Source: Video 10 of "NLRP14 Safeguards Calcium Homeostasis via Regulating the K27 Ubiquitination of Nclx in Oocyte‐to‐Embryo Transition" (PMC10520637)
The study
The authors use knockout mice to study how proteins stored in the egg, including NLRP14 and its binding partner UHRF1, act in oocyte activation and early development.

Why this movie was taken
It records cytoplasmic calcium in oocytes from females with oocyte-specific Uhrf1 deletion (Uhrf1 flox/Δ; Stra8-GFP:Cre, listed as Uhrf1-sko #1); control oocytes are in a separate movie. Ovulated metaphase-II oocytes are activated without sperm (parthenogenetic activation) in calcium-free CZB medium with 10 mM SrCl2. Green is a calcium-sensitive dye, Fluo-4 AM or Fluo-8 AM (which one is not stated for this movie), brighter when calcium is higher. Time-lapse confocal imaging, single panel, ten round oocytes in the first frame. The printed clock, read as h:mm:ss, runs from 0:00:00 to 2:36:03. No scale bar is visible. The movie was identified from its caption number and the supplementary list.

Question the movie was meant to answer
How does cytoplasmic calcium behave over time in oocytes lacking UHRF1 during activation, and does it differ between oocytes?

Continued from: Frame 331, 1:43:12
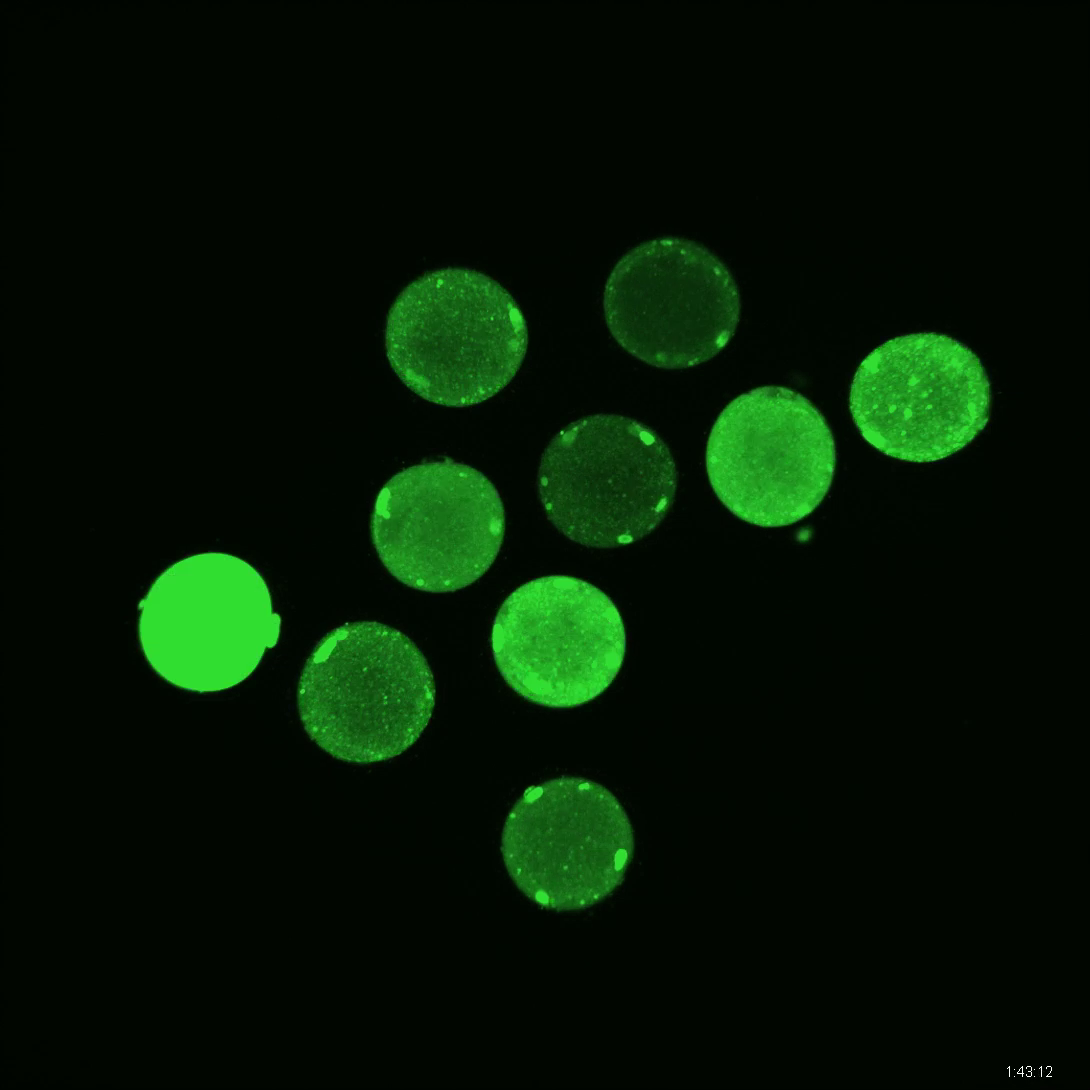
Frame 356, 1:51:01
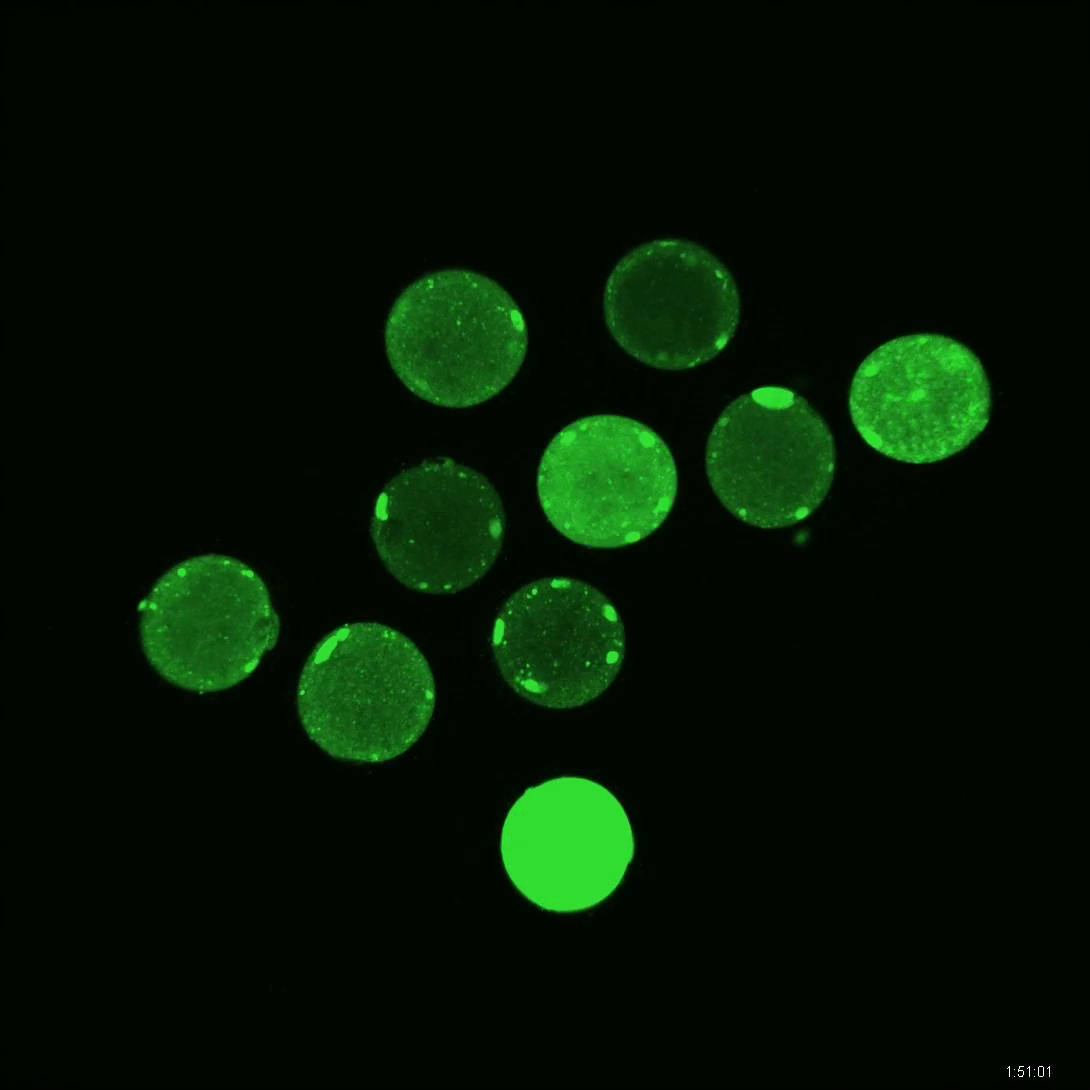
The UHRF1-lacking eggs finish their cluster of discharges, then most stay in the refilling phase until two fire again. The central egg's two neighbours both fall at 1:44:08, after two and a half minutes. The many-patched and leftmost eggs clear by about 1:44:45 and 1:45:05, after under two minutes, again showing that SERCA and the other pumps cope with small and large releases alike.

The lowest egg fires at 1:50:05 and saturates, and the central egg rises moderately by 1:51:01. Each does so about 14 minutes after its previous transient, and in the same order, lowest first. Shared timing with such different amplitudes suggests independent thresholds and store contents with similar refilling times. The rightmost egg stays raised and granular.

The flattened body on the right-hand neighbour fills with dye signal and widens while its egg's cytoplasm stays low. This supports a separate compartment, probably the first polar body, whose calcium control or dye content is changing. The leftmost egg's cap dims with its egg, favouring shared cytoplasm, although a partly sealed second polar body remains possible.

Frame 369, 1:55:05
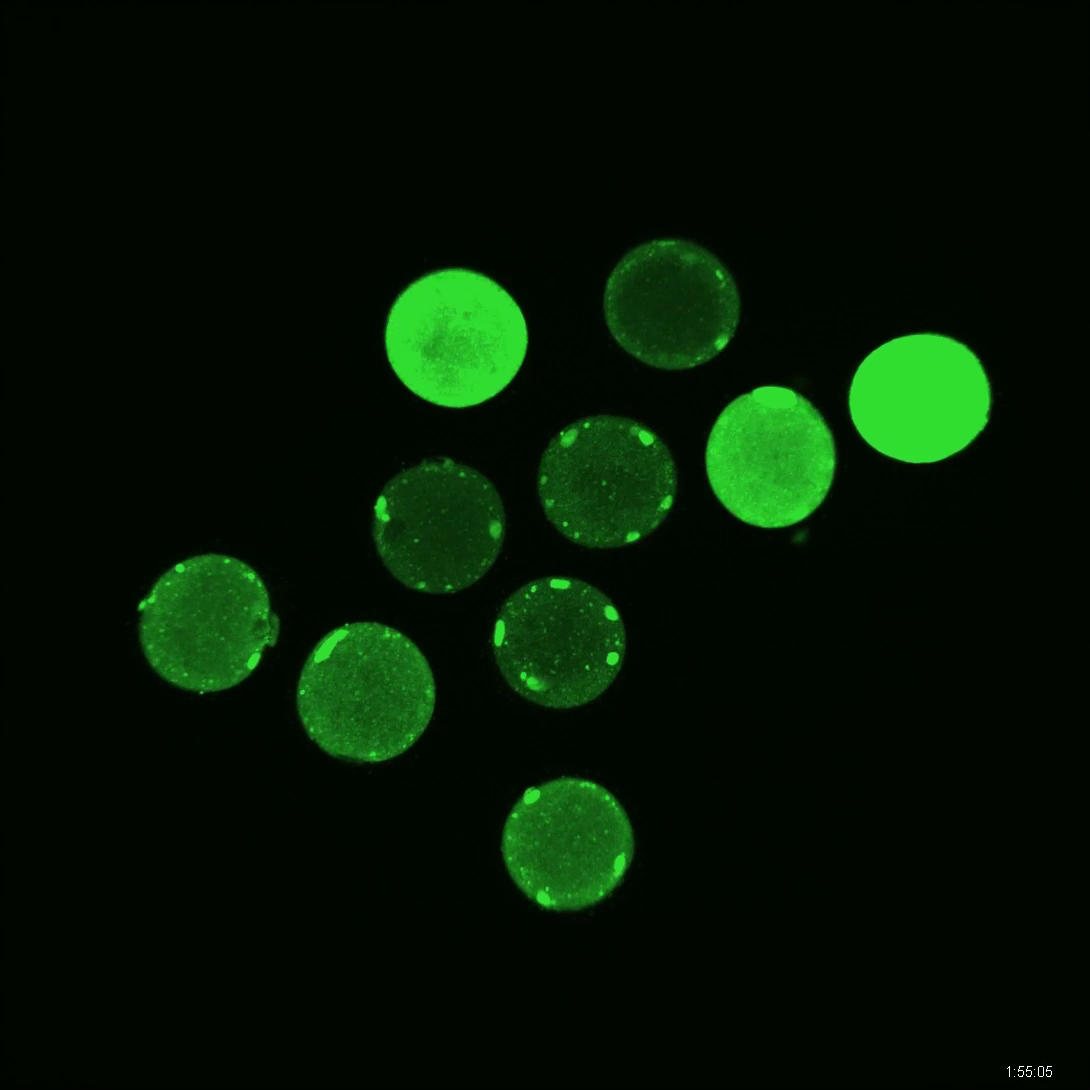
The top-left and rightmost UHRF1-lacking eggs discharge together again, both saturating between 1:52:16 and 1:53:12, about 13 minutes after their previous shared peak. Over the same interval the lowest and central eggs recover, and the top-right egg between the discharging pair stays low, so similar refilling times remain likelier than a shared stimulus. The rightmost egg fires from an already raised, granular signal, so its stores can apparently discharge again without the cytosol first returning to low.

The central egg's right-hand neighbour fires at 1:54:27, about 13 minutes after its last onset and sooner than the 18 minutes before that, so intervals do not lengthen strictly in every egg. Slow reloading by SERCA and strontium entry probably sets the range. Its polar-body-like cap was already bright at rest, consistent with a separate compartment or trapped dye.

The top-left egg is again leaving saturation slowly, probably as release tapers. Its dimmer centre reappears first, as expected because less dye signal comes from there even at rest.

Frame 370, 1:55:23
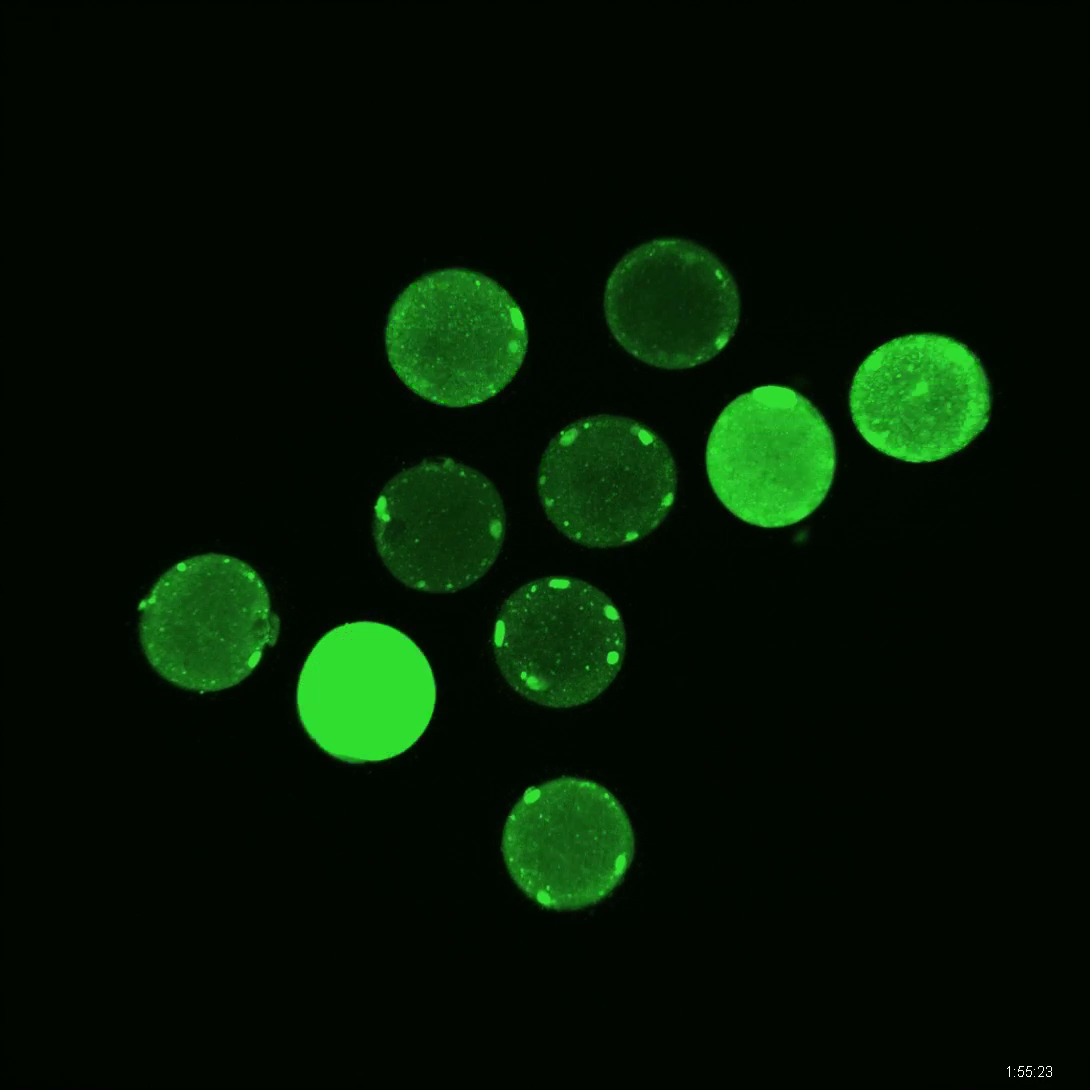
The lower-left UHRF1-lacking egg discharges its stores just as two others shut off. Within 18 seconds its cytoplasm goes from a low, granular signal to saturation, too abrupt for strontium entry alone and typical of regenerative IP3-receptor release. Its previous discharges began at 1:15:03, 1:26:37 and 1:39:46, so its cycles have lasted about 12, 13 and now nearly 16 minutes; refilling is slowing.

The top-left egg now collapses to a low, granular signal, ending a large transient that lasted about two and a half minutes. The slow decline followed by a sudden fall repeats its earlier staged ending: release probably tapers, then stops, and SERCA and the other pumps clear the rest. The rightmost egg leaves saturation in the same 18 seconds but stays raised and granular, as after its last discharge; overloaded cytosol or dye held in organelles could explain this.

The central egg's right-hand neighbour holds its plateau, so these endings are not shared by every active egg.

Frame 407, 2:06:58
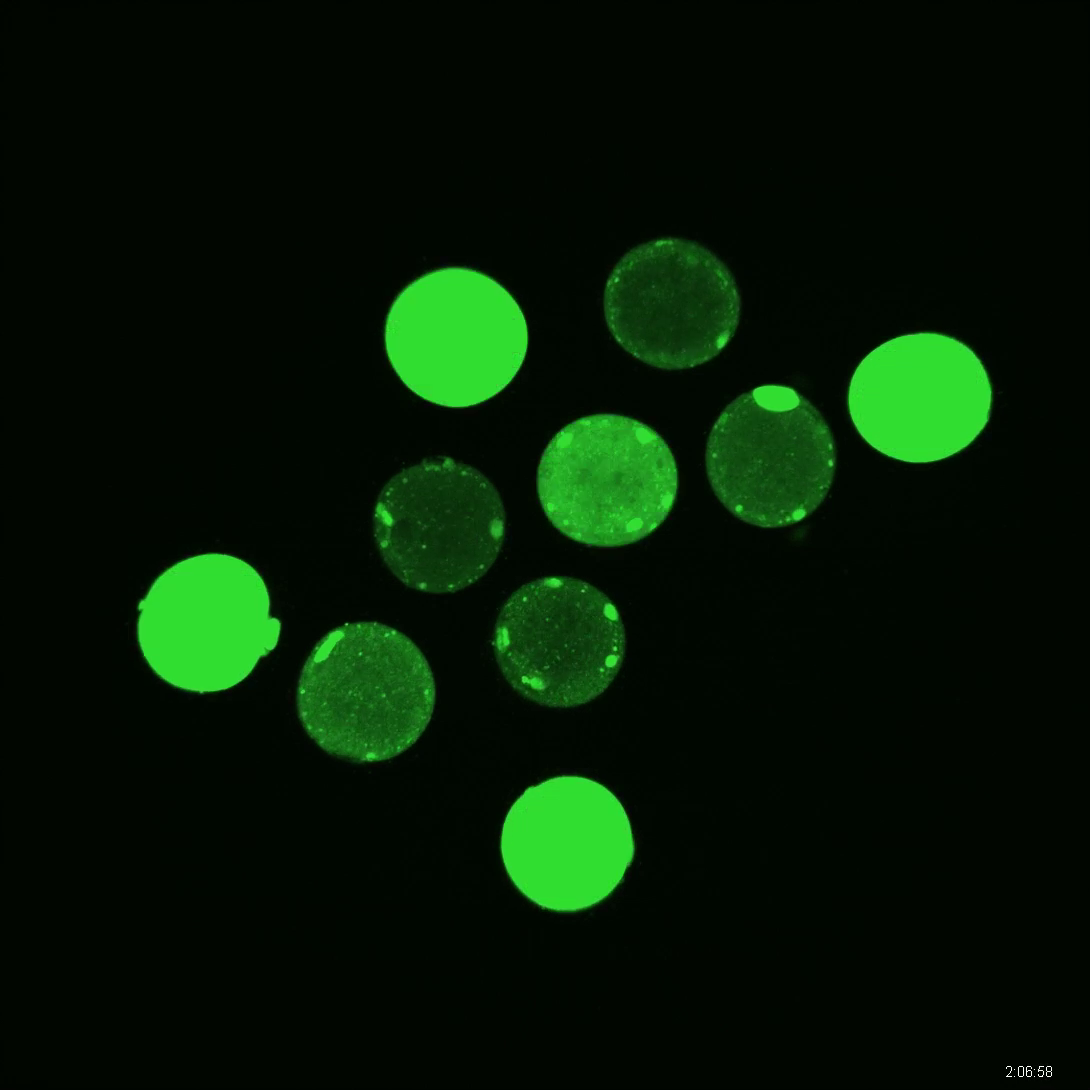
Four UHRF1-lacking eggs discharge within about two minutes after a mostly quiet refilling period: the leftmost and lowest fire at 2:05:24, the top-left follows about a minute later and the central egg rises moderately by 2:06:58. The central and lowest eggs also fired within a minute of each other 15–16 minutes ago, again with very different amplitudes. This probably reflects similar refilling times with different store contents; five other eggs stay low, which weakens a shared stimulus.

The rightmost egg fires at 2:04:28, about two minutes ahead of its usual partner, the top-left. That slippage supports separate clocks. The leftmost egg's large peaks are now 14, 18 and 22 minutes apart, so its reloading is slowing.

Shutdown still works: the central egg's right-hand neighbour recovers at 1:56:58, the lower-left egg by 1:57:54, and the many-patched egg fires at 2:01:01 and clears within about a minute and a half. The leftmost egg's knob again brightens with its egg, favouring shared cytoplasm, though saturation hides any difference.

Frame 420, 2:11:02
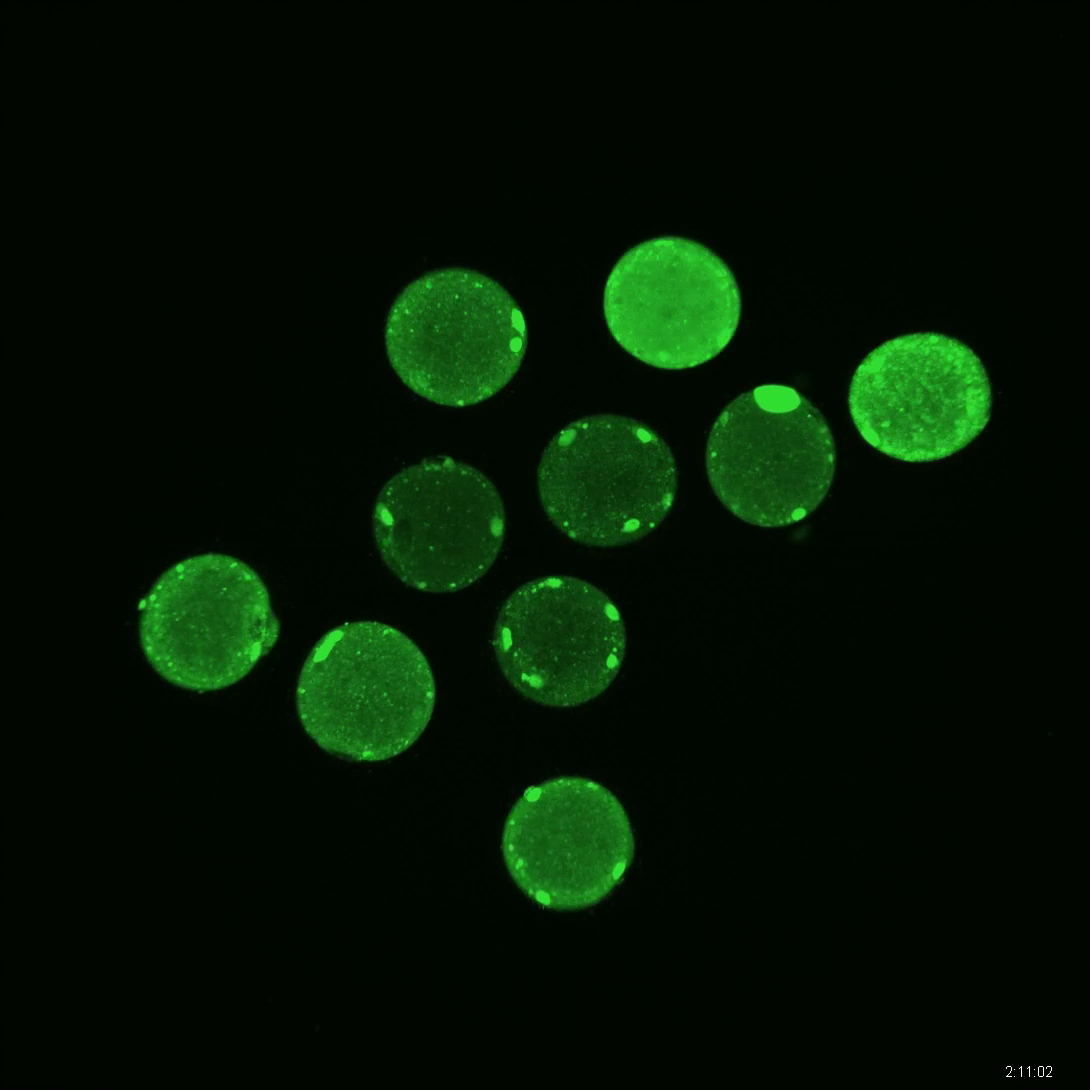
All five active UHRF1-lacking eggs shut down their release, one by one. The leftmost clears by 2:07:35, the lowest by 2:08:13 and the central by 2:08:50, while the top-left passes through a dimmer stage to low signal by 2:09:47. The rightmost leaves saturation by 2:08:13 but again stays raised and granular. The rightmost egg's discharge lasts over three minutes and the leftmost's under two, although both saturate, so how long IP3 receptors keep releasing is not set simply by peak size.

The lowest and leftmost eggs settle at a higher diffuse signal than eggs that stayed quiet. Residual strontium or calcium, or more dye, could explain this; SERCA and the other pumps still end the spikes.

The top-right egg, the first to fire in this movie, now discharges again after 49 silent minutes, while its neighbours stay unchanged. Its low signal throughout that gap therefore did not mean exhausted stores, and this peak is its strongest so far. A long pause followed by a strong discharge fits slow reloading. The leftmost egg's knob dims with its egg, still favouring shared cytoplasm.

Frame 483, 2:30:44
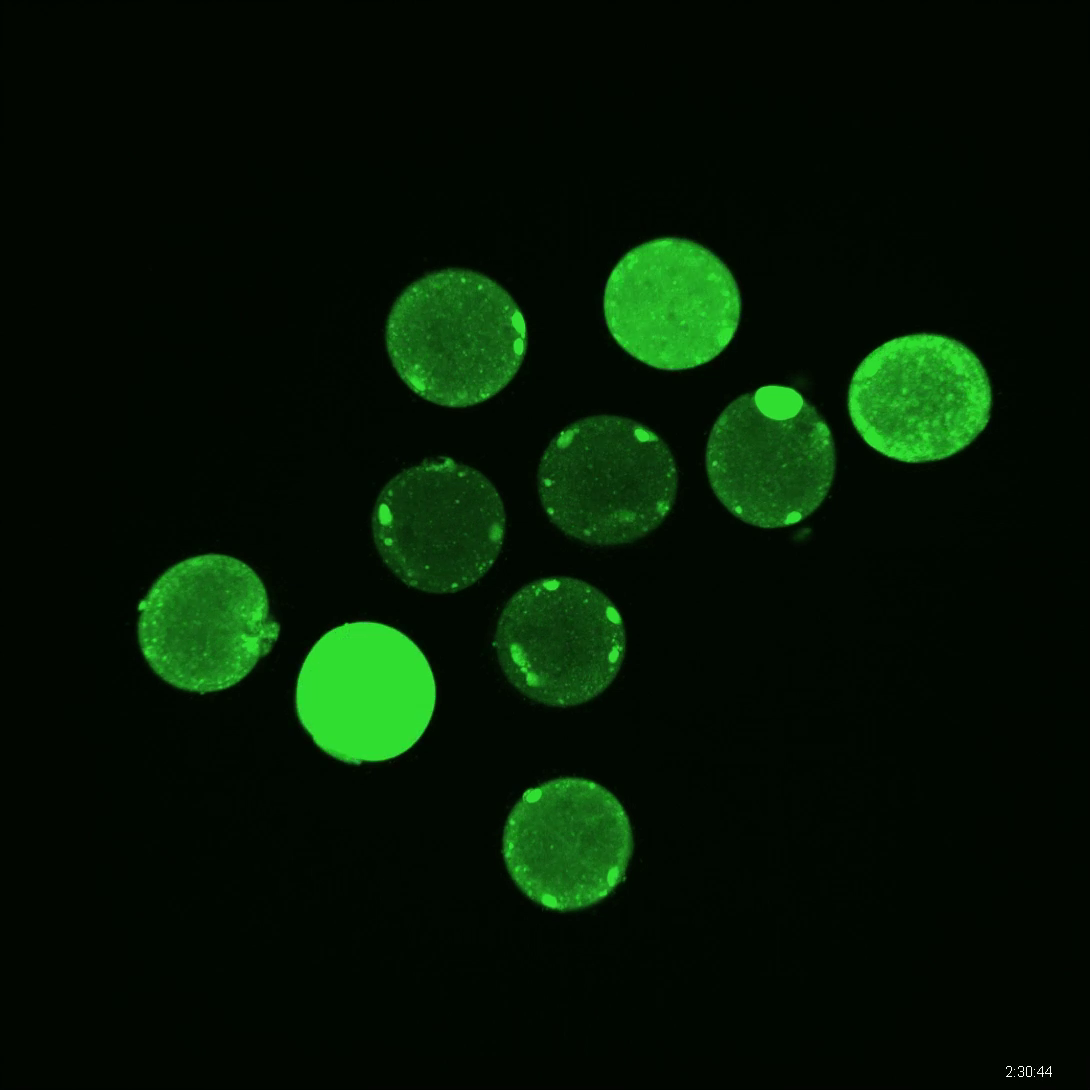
Nine of the ten UHRF1-lacking eggs discharge their stores in a staggered sequence, so strontium-driven cycling persists after two and a half hours. The lower-left egg fires at 2:11:21, the central egg's left-hand neighbour at 2:11:58, its right-hand neighbour at 2:16:21, the rightmost at 2:18:32, the many-patched and top-left near 2:21, the lowest near 2:22:40 and the central egg at 2:24:29. Each recovers within about one and a half to three and a half minutes, except that the rightmost again stays raised and granular. IP3-receptor shutdown and SERCA uptake therefore still work.

After a quiet spell the top-right and lower-left eggs fire together at 2:30:25, each about 19 minutes after its last onset. The left-hand neighbour's gap has reached 30 minutes and the right-hand neighbour's 22, both their longest, which fits slower refilling. Eggs tend to keep their own strength: the lower-left saturates while the top-right reaches a lower peak, probably reflecting different store or dye loads.

The leftmost egg stays silent. Its cortical knob becomes lobed and granular without a clear change in cytosolic signal, which could be a fragmenting second polar body or other cortical remodelling.

